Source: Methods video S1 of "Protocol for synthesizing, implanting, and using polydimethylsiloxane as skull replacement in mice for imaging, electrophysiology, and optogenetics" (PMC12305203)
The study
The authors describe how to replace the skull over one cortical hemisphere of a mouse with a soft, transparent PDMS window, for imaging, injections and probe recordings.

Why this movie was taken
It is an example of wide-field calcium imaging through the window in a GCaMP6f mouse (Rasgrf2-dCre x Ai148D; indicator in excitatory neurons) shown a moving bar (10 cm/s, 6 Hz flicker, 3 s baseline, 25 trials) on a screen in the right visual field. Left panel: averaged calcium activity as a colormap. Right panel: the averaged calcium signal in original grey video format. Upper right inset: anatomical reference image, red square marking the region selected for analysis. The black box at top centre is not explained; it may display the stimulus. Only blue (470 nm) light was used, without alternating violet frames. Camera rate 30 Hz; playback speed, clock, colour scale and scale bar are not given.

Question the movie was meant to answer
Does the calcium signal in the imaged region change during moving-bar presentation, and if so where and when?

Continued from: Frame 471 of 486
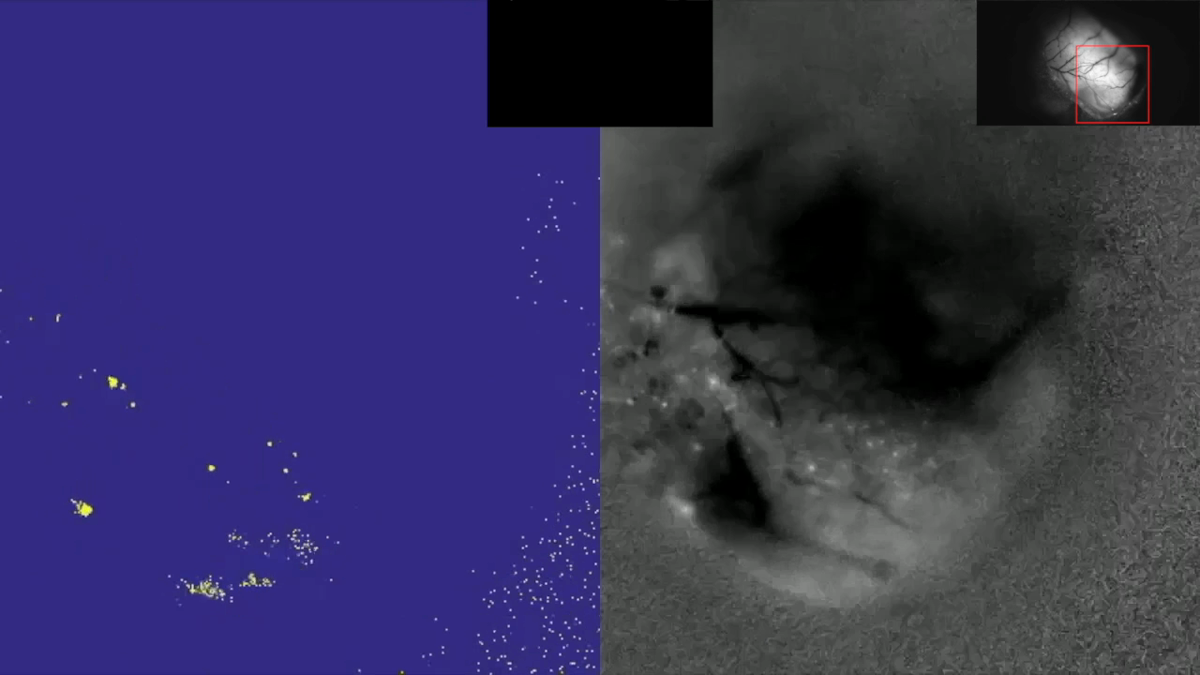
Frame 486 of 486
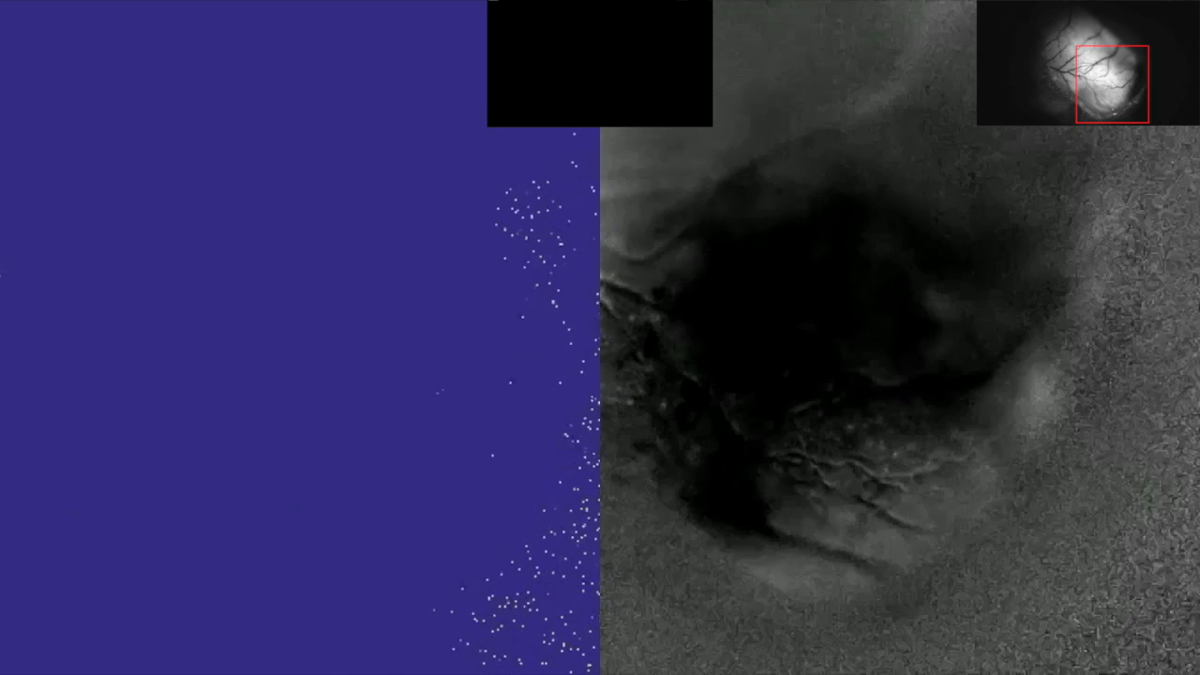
The excitatory populations have stopped giving any detectable visual response now that the bar is gone, and the cortex ends darker than it began. The elongated patch's foot and the scattered points drop below threshold within about five frames and the grainy lower-rim signal follows shortly after, leaving only margin speckle. Calcium clearance and indicator decay after drive ends fit this loss.

Decay alone should return GCaMP6f signal toward baseline, yet the dark area deepens and spreads across recently active cortex. This dimming is well under way before paired light and dark vessel edges emerge, so lagging blood absorption probably starts it. Movement then adds to it, perhaps also producing the bright spot at the margin. Suppressed firing remains possible, but blue light alone cannot show it.

Overall, the bar evoked repeated calcium rises at several cortical sites, beginning after it entered view. The inward shift from both original patches is well supported, because the advancing fronts moved into cortex that had not yet darkened. The exact heights and timing of the separate rises and dips are less secure, because blood and movement reshape them.

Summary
Excitatory cortical neurons carry GCaMP6f, so firing lets calcium in and brightens the tissue. Right-field visual signals reach this hemisphere largely through the thalamus. Times are frame numbers. The bar's checks reverse every four or five frames; if 6 Hz means six reversals per second, a frame is about 40 ms and the bar's pass lasts about 18 s.

The cortex is at baseline until the bar enters at frame 20. At frames 59–63, about 1.6 s later on that clock, excitatory populations respond at three separate sites: a large patch near the window margin, an elongated patch apart from it, and a small third site. The first response is widest near 84, then declines unevenly by 146. Further rises peak near 181, 275 (the broadest), 325–351, 387 and 451. Meanwhile activity moves inward from the large and elongated patches, forms a nearly closed ring by 318, and fills it by about 350. The response collapses as the bar leaves at 471. By 486 nothing focal remains, and previously active cortex is darker than at baseline. Increased blood absorption and brain movement probably shape this dimming and some peaks and dips.

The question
Yes: the GCaMP6f signal in the imaged region changes during bar presentation. Frame 1 has no focal response; frames 63 and 74 show strong, smooth-edged patches in both views, too broad and too far from vessels to be explained by noise or movement alone. As to where and when, the cortex near the margin and at the elongated patch peaks first, around 70–85; the strip between them peaks last, around 350–390. The sites probably include V1 and higher visual areas, but orientation and area borders are not given. Exact latency depends on the flicker clock, the baseline appears trimmed, and blue light alone leaves blood and movement mixed into the later rises and dips. No blank-trial comparison is shown.

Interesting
1. Peak times run smoothly inward from both original patches and meet in a central strip, and the fronts advance into cortex that has not yet darkened. This fits a bar sweeping across mirror-image maps; in mouse cortex horizontal position reverses at the V1–LM border, near the vertical meridian (PMC5218535). High confidence in the convergence, moderate in retinotopy, low in the areas. Sign maps from bars drifting in opposite directions would test this.

2. Darkening follows activity: almost everywhere that responds, it comes after the local peak, typically by about 100 frames, and sites that peak later darken later. Delayed blood-volume increase is likely, with movement adding; others report a fluorescence decline after visual responses that may come from vasodilation (PMC5218535). Suppressed firing remains possible. Moderate confidence. Interleaved violet or green-reflectance frames, with spike recordings through the window, would separate them.

3. Calcium rises about six times during one bar pass. The checks reverse about 106 times at a steady pace, so single reversals cannot set these rises. The second to fourth each recruit about a third new cortex, which suits receptive fields reached in turn; the last two mostly revisit tissue. The margin and the whole field brighten and darken with them, so a shared movement, blood or scattered-light component is probable; low confidence in any one cause. Changing bar speed, correcting for blood, and comparing motion-registered single trials would help.

